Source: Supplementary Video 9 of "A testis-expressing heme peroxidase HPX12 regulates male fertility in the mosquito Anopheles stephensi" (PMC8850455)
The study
The authors inject adult males with double-stranded RNA against HPX12, or against bacterial LacZ as control, and examine the male reproductive organs, sperm and fertility. For live sperm, dissected male organs are covered with a coverslip and gently pressed until they rupture. Spermathecae of mated females are also dissected and gently cracked to see the sperm.

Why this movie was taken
The caption gives only the number, and the text does not cite this video. It is probably one of the live recordings of released sperm. Whether it shows a male organ or a mated female's spermatheca, and whether it is control or HPX12 knockdown, is not known. It appears to be transmitted light without fluorescent markers; colours are not reporters. The paper used a 40x objective for sperm motility. One portrait-format view lies in the centre; the blurred side bands and 'InShot' mark come from editing software. No clock or scale bar; frame interval unknown.

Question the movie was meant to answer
Are sperm visible in this preparation, and do they move, and how?

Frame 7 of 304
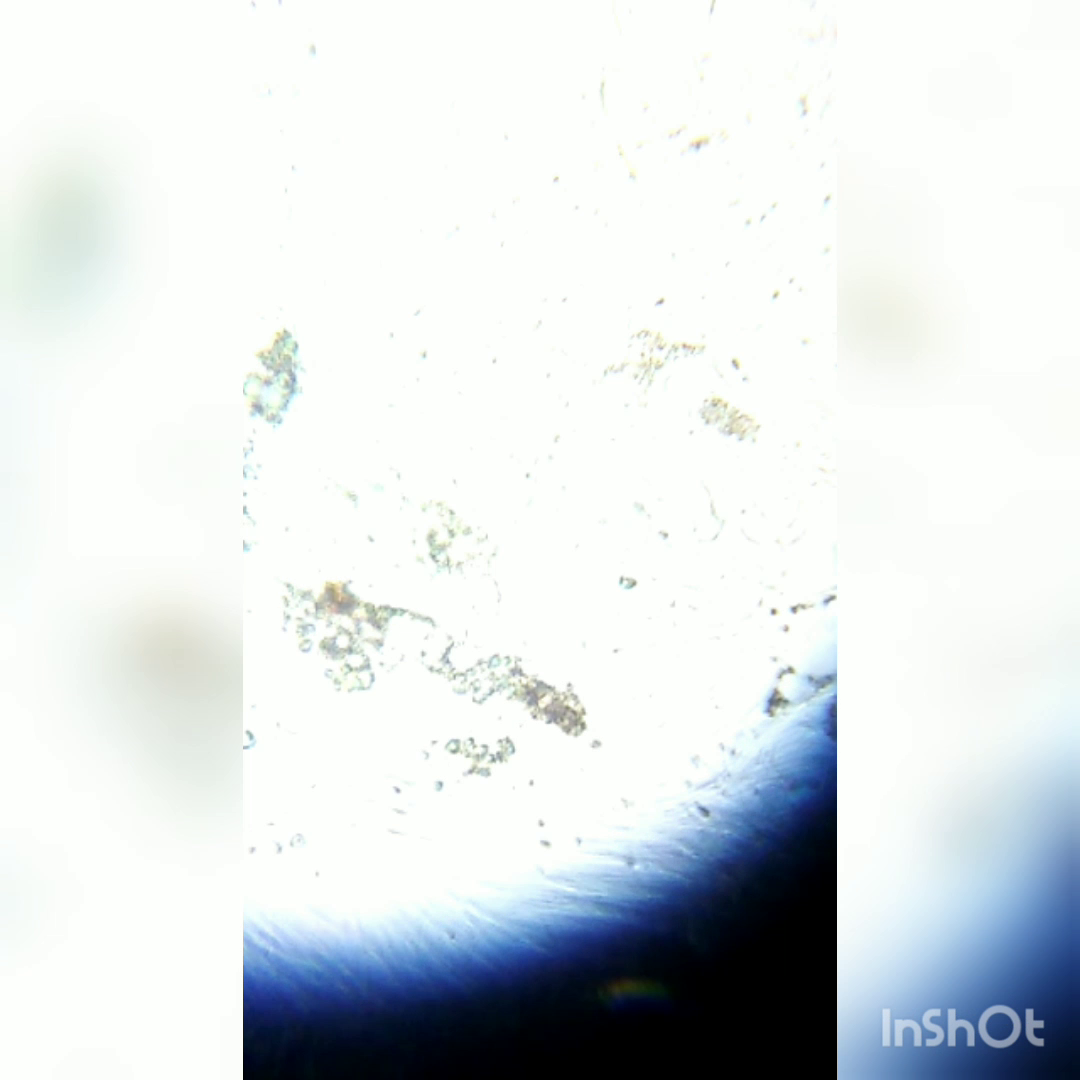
This is a crushed preparation of mosquito reproductive tissue, probably a ruptured male organ, though a mated female's spermatheca is not excluded. In Anopheles, spermatids elongate side by side in testis cysts, and mature sperm pass to the seminal vesicle, then at mating to the female's single spermatheca. Each sperm is a thread with a thin, needle-like head and a long flagellum. Dynein slides the axoneme's microtubules to bend it in waves, powered by ATP, partly from mitochondrial derivatives running along the tail. HPX12 is a heme peroxidase, and the study asks whether sperm suffer without it, perhaps through oxidative damage; this clip's treatment is unknown.

Here the tissue has already broken open. Clumps of rounded, refractile bodies, probably detached cells or secretory granules and droplets, lie among scattered particles. The best candidates for sperm are fine, roughly parallel filaments packed along the dim margin, which fit a mass of aligned flagella, although tissue fibres could look similar. A few faint curved threads lie in the open fluid; overexposure there could hide many more. One frame cannot show beating. Bending waves travelling along these filaments while the clumps stay put would mark live sperm; everything shifting together would mean flow or stage movement.

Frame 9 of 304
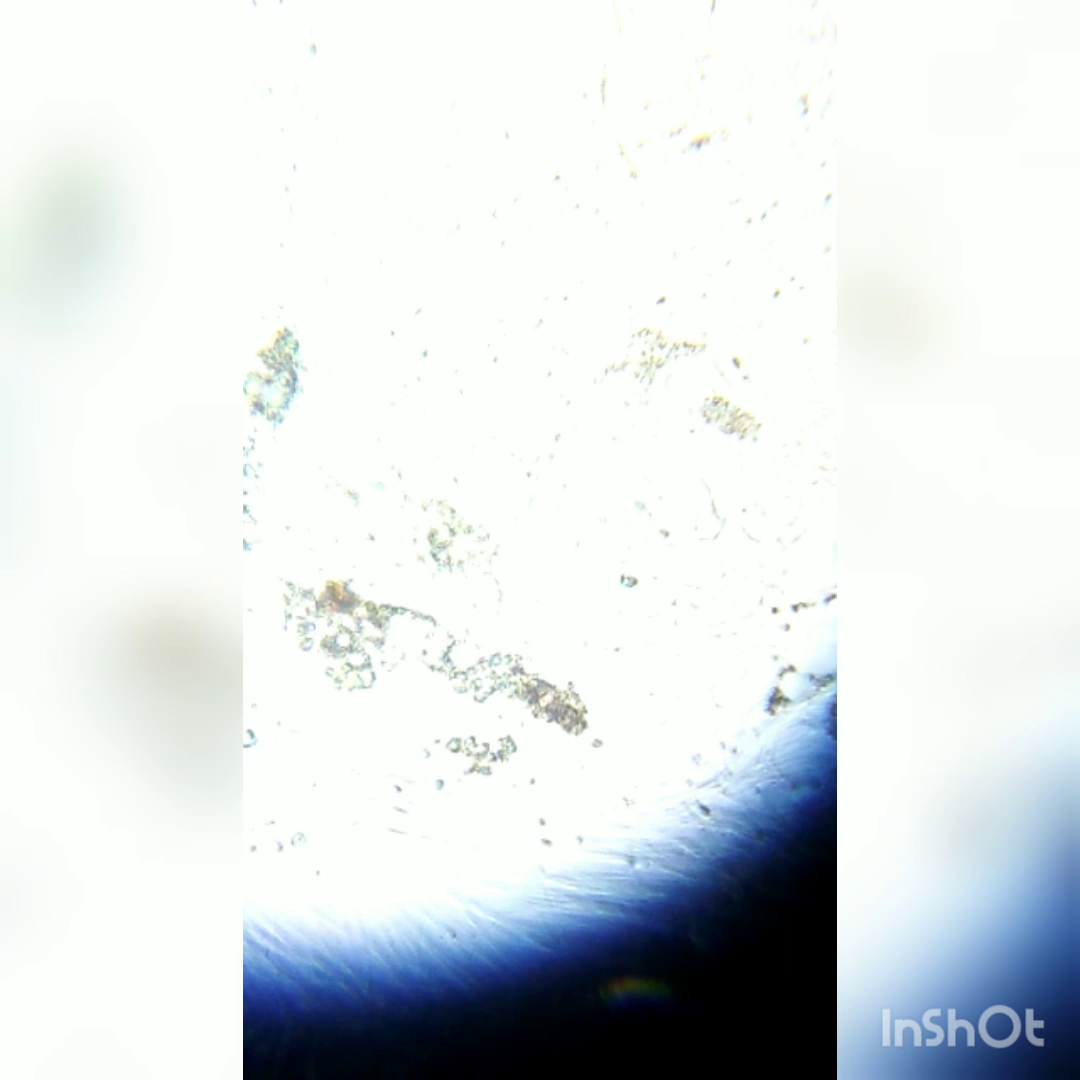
The marginal filaments show no movement that can be told from noise, and two frames this close together could not establish flagellar beating anyway. Their fine light-and-dark streaks differ slightly, but once a very small shared shift is allowed for, the texture matches about as well as faint texture can in so overexposed a view. The cell clumps and the dark particles lying among the filaments share that shift, as when the slide or camera moves. Focus flicker or video compression is enough to explain the rest, and no wave can be followed along a tail driven by dynein.

The curved threads in the open fluid hold their shape, so they show no sign of swimming. The smooth dark arc is probably the edge of the illuminated field rather than a tissue boundary, so the filament mass may extend into the overexposed area, where thin flagella would lose contrast and any beating would be hidden.

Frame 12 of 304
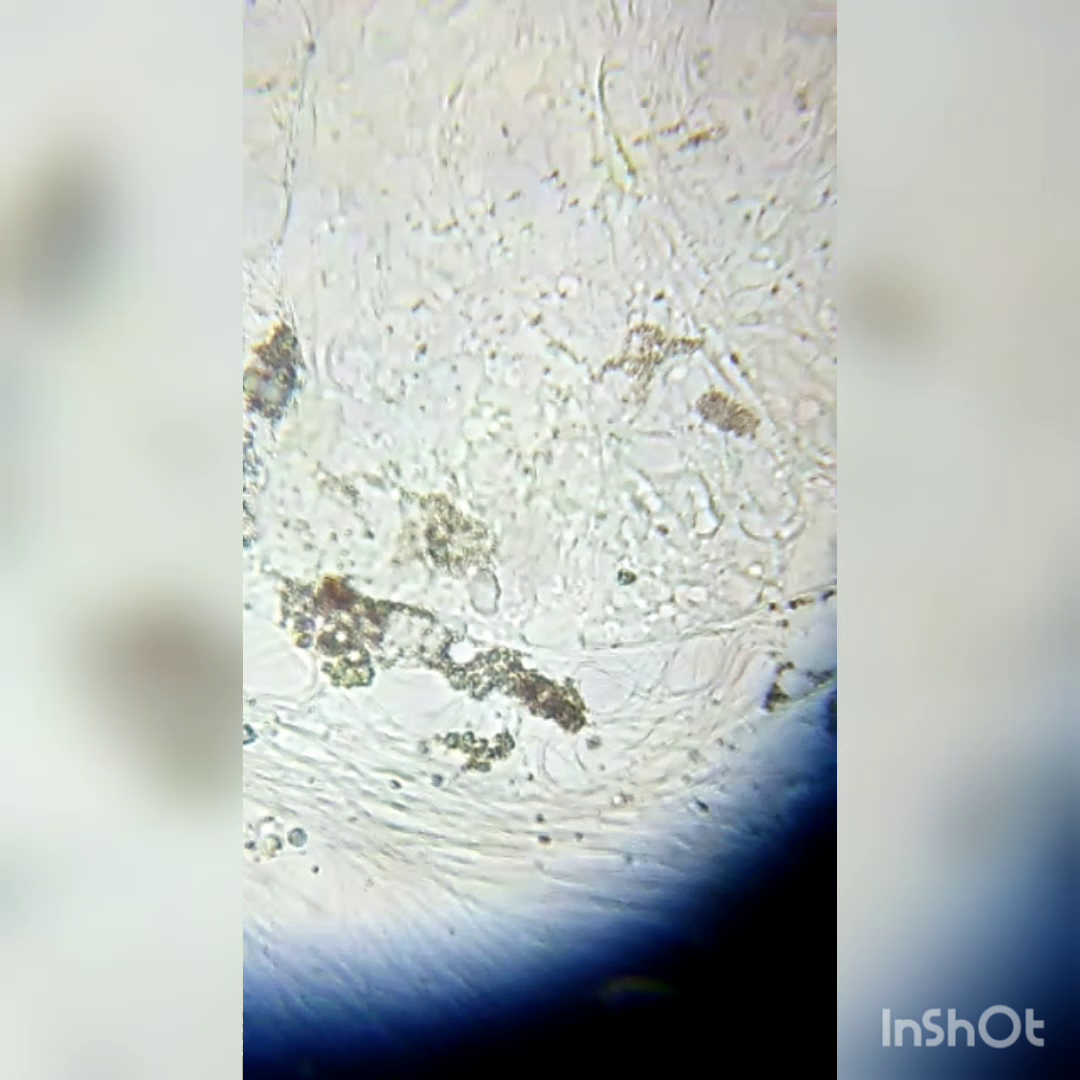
The filaments at the margin belong to a much larger mass of probable sperm tails, and the region I called open fluid is crowded with threads, vesicles and granules. The camera's exposure dropped, so this is newly revealed contrast, not sperm released during the interval. Below the cell clumps, many filaments run side by side in sweeping curves, then splay into separate arcs around the tip of the longest clump and around clear pockets. Long, flexible flagella packed together and partly loosened by the crush would lie this way; muscle or connective fibres remain possible, and no sperm head is identifiable.

A thin, curved line separates this mass from the vesicle-rich material, perhaps a remnant of organ wall or a fluid boundary. The thicker looped outlines beyond it could be membrane folds or tracheoles rather than single sperm.

Over the few frames after the exposure drop, the arcs largely keep their shapes, so travelling flagellar waves are not demonstrated. Thin threads also cross the clear pocket between the longest clump and the small clump below it, where tails would have the most room to bend.

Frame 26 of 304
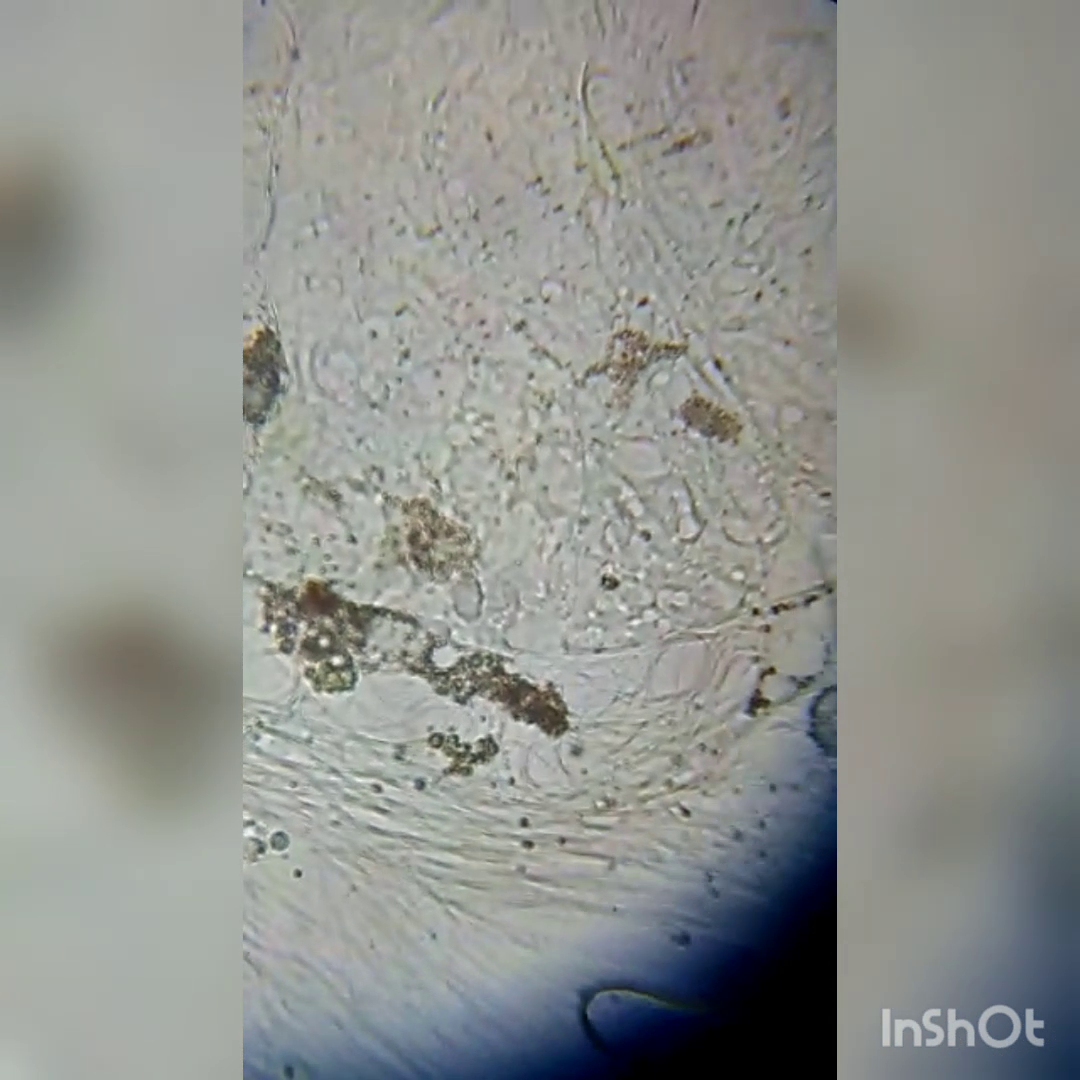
Probable sperm tails are bending in one place, the clear pocket between the longest cell clump and the small clump below it, while the rest of the mass is carried passively. Curved threads at the pocket's edge sweep across it and are replaced by nested arcs within these frames, so the pattern there is largely redrawn. Around it, filaments, clumps, vesicles and loose granules shift the same small distance in the same direction, mostly late in the interval, and keep their spacing, which points to slide or camera movement. Because the pocket changes shape against that fixed surround, focus or stage drift cannot explain it well. Dynein-driven bending of flagella with room to move is the likeliest cause; fluid shifting inside the pocket and dragging loose threads is the main alternative.

The packed filaments keep their parallel sweep, and the thin arcs splayed beside the longest clump's tip keep their layout.

With exposure falling further, more filaments appear toward the dark rim, supporting the idea that the tissue continues past it. The hooked strand there looks too thick for a single flagellum; a tracheole or fibre is possible, as is debris in the optics.

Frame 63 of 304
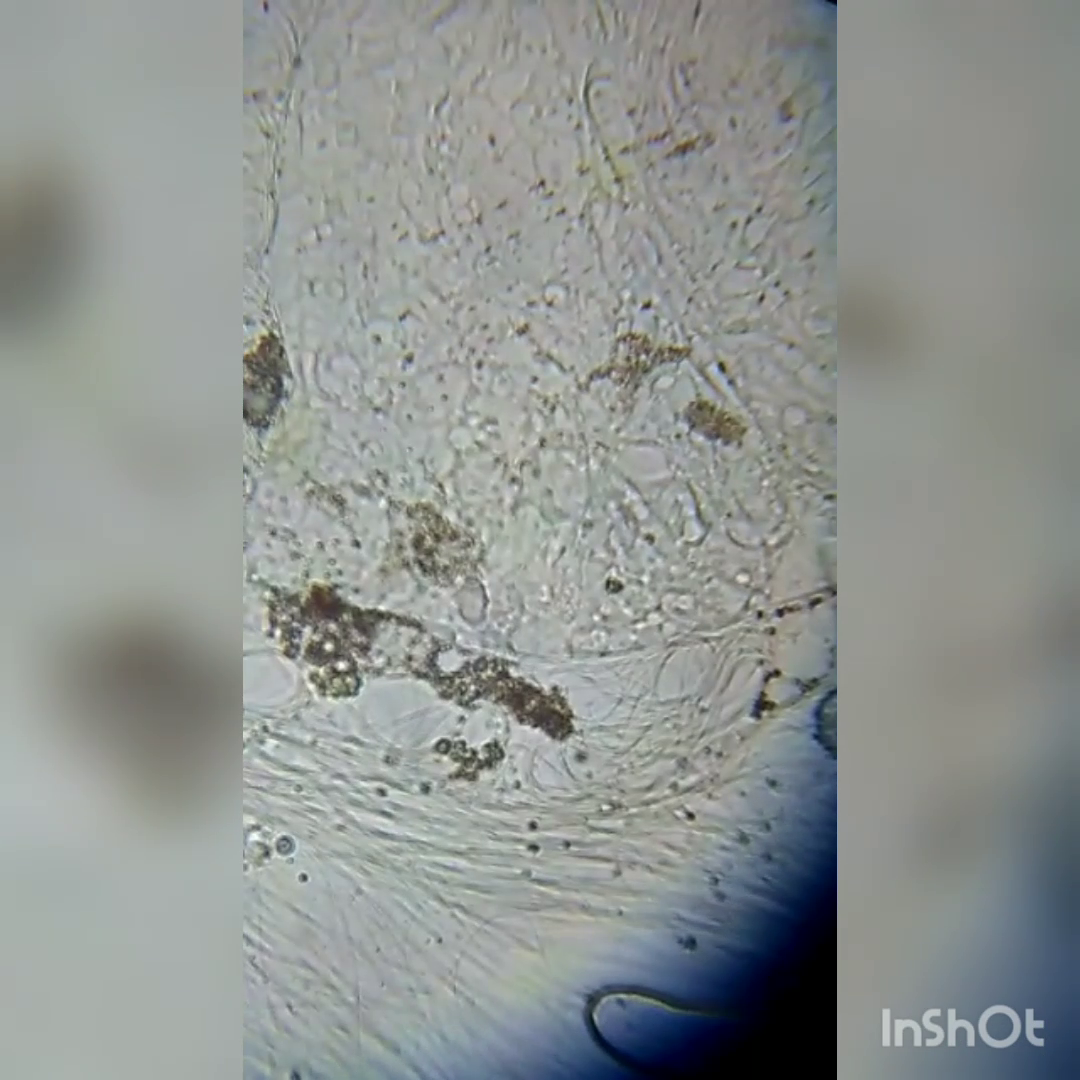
Threads in the clear pocket below the longest clump keep bending, which is how loosely held, active flagella would behave. Nested arcs curl through the pocket in the first half of the interval and give way to straight diagonal threads stretched across it, while a dark granule in the pocket is pushed along by more than its own width. Crests move mainly toward the clump's tip, as in waves passing along tails. Moving threads make muscle or connective fibre less likely here: in Drosophila, sperm and chordotonal neurons are the only cells whose cilia or flagella contain dynein motors (PMC8565470). No head is visible.

Elsewhere the probable tails form a largely stationary tangle. As focus sharpens, the loosened region between the longest clump and the dim margin resolves into many separate, crossing threads of even width, which hold their layout. Granules embedded among the parallel tails keep their spacing and share the clumps' slight drift, so no beating reaches them.

Packing, adhesion to the glass, immature tails or injury from the crush could each hold these others still. The unknown treatment prevents any link to HPX12.

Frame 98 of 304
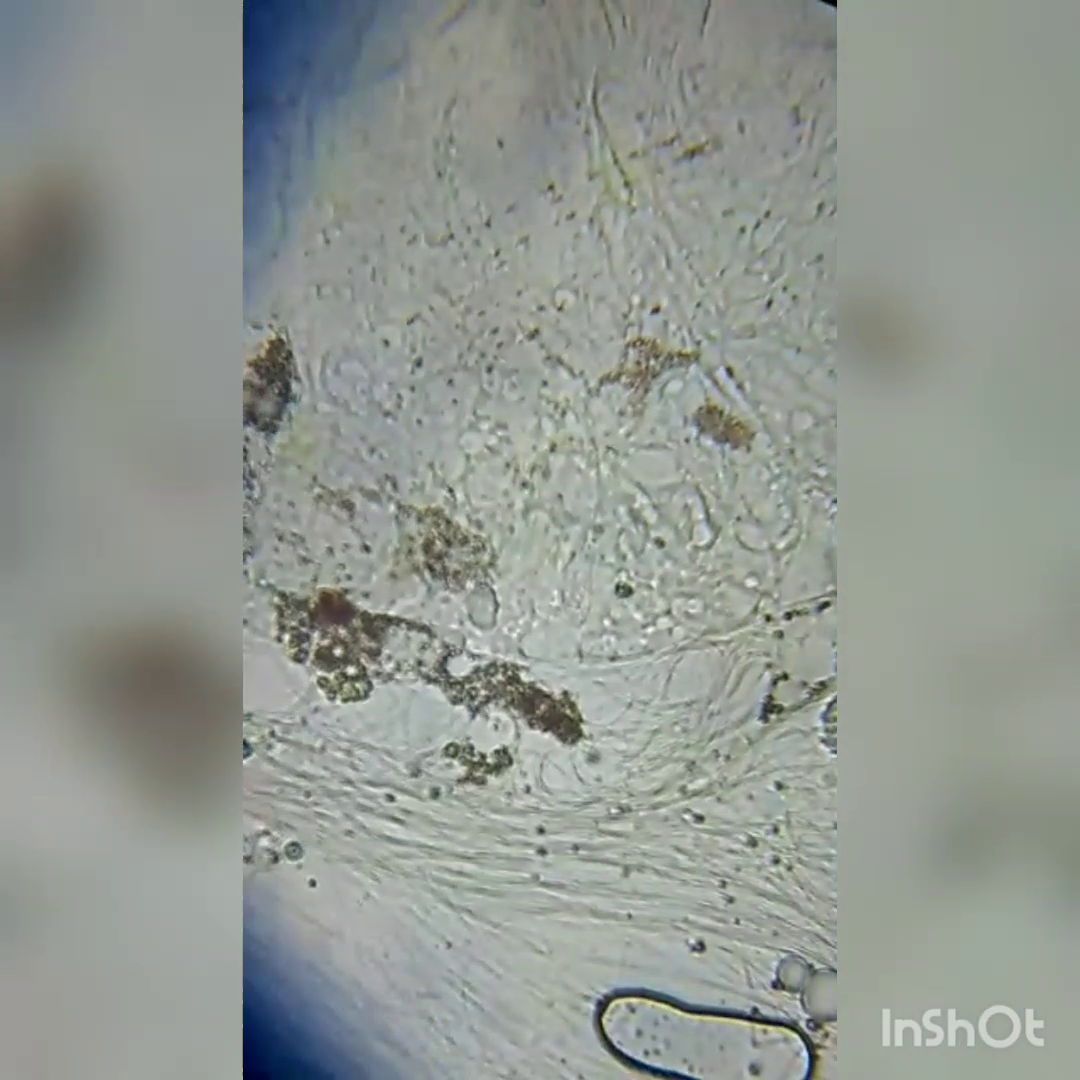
Threads in the clear pocket below the longest clump go on changing shape, while the mass of probable sperm tails around it stays put. The diagonal threads leave the pocket and, by the end, a nearly upright one stands across it. Small granules at its inner end regroup beside a curved thread. The surrounding clumps did not move in this way, so the bending is local, probably from flagella still driven by dynein. No thread leaves the pocket, so there is no net swimming.

The dark zone swept inward and withdrew while the tissue beneath kept its layout, so it is a shadow from camera or eyepiece alignment, not a biological boundary. With it gone, the parallel filaments continue unbroken past the former rim, as expected for long flagella lying in a broad bundle.

The hooked strand I suggested might be a tracheole or fibre is part of a closed, sausage-shaped outline with a thick refractile edge and round neighbours, so it is probably a trapped bubble or fluid droplet.

Granules among the packed tails, the cell clumps and the coarse loops in the vesicle-rich area made the same slight shift and kept their spacing, and the fine arcs at the longest clump's tip held their form.

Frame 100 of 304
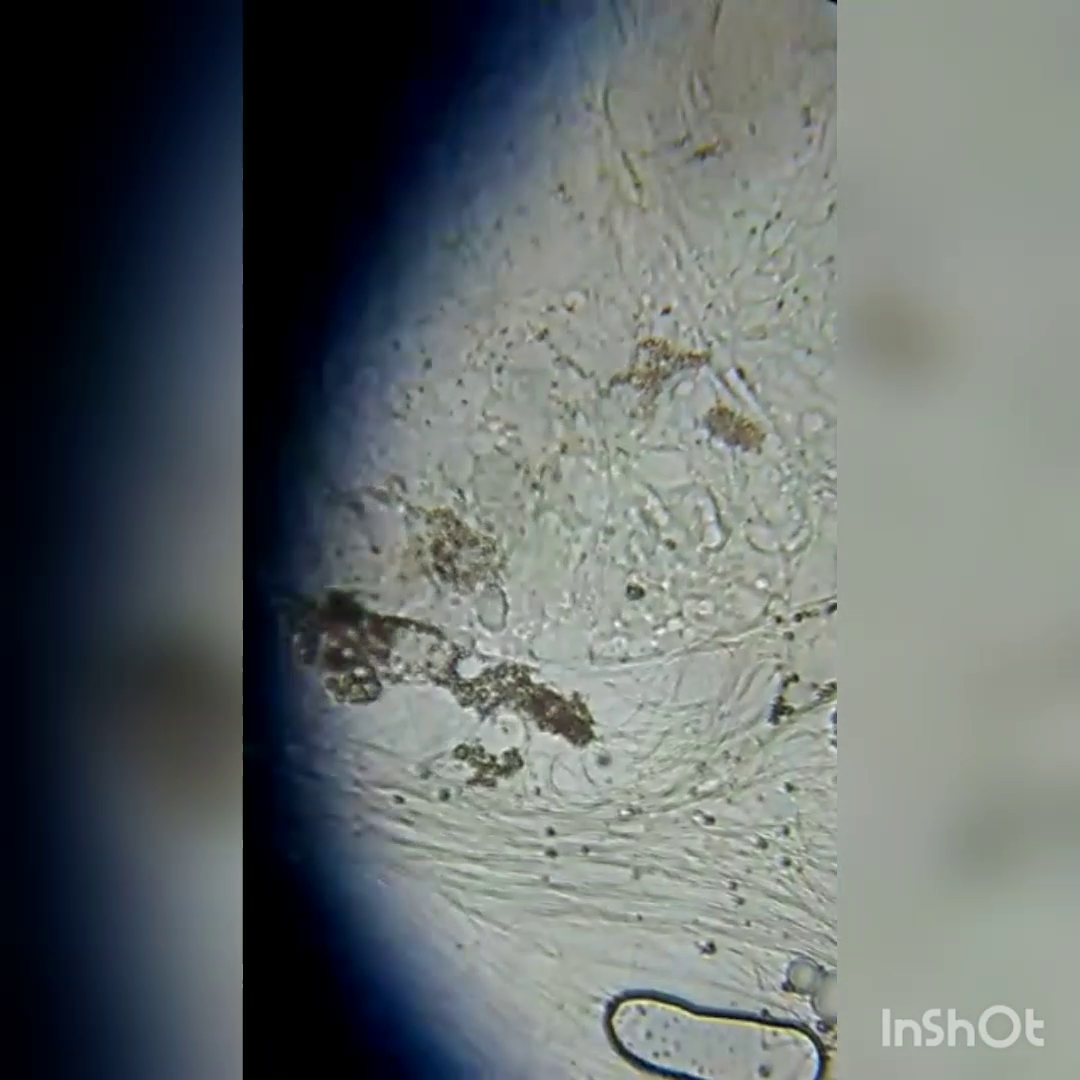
The probable sperm tails show no propulsion over these two frame steps. The cell clumps, loose granules, parallel filaments and trapped bubble all shift by nearly the same small amount and keep their spacing. The bubble or droplet matters here because it has no motor, yet it moves in step with the tails, so the slide or camera probably moved. The clump lost from the vesicle-rich side was not displaced or broken down; the same alignment shadow covered it.

In the clear pocket below the longest clump, where threads have been bending, the upright thread keeps almost the same place. The bending there is slow compared with two frames, so this neither adds to nor weakens the case for active flagella. The loosened threads at the clump's tip still form a curl much like before, and the granules around them are not jostled.

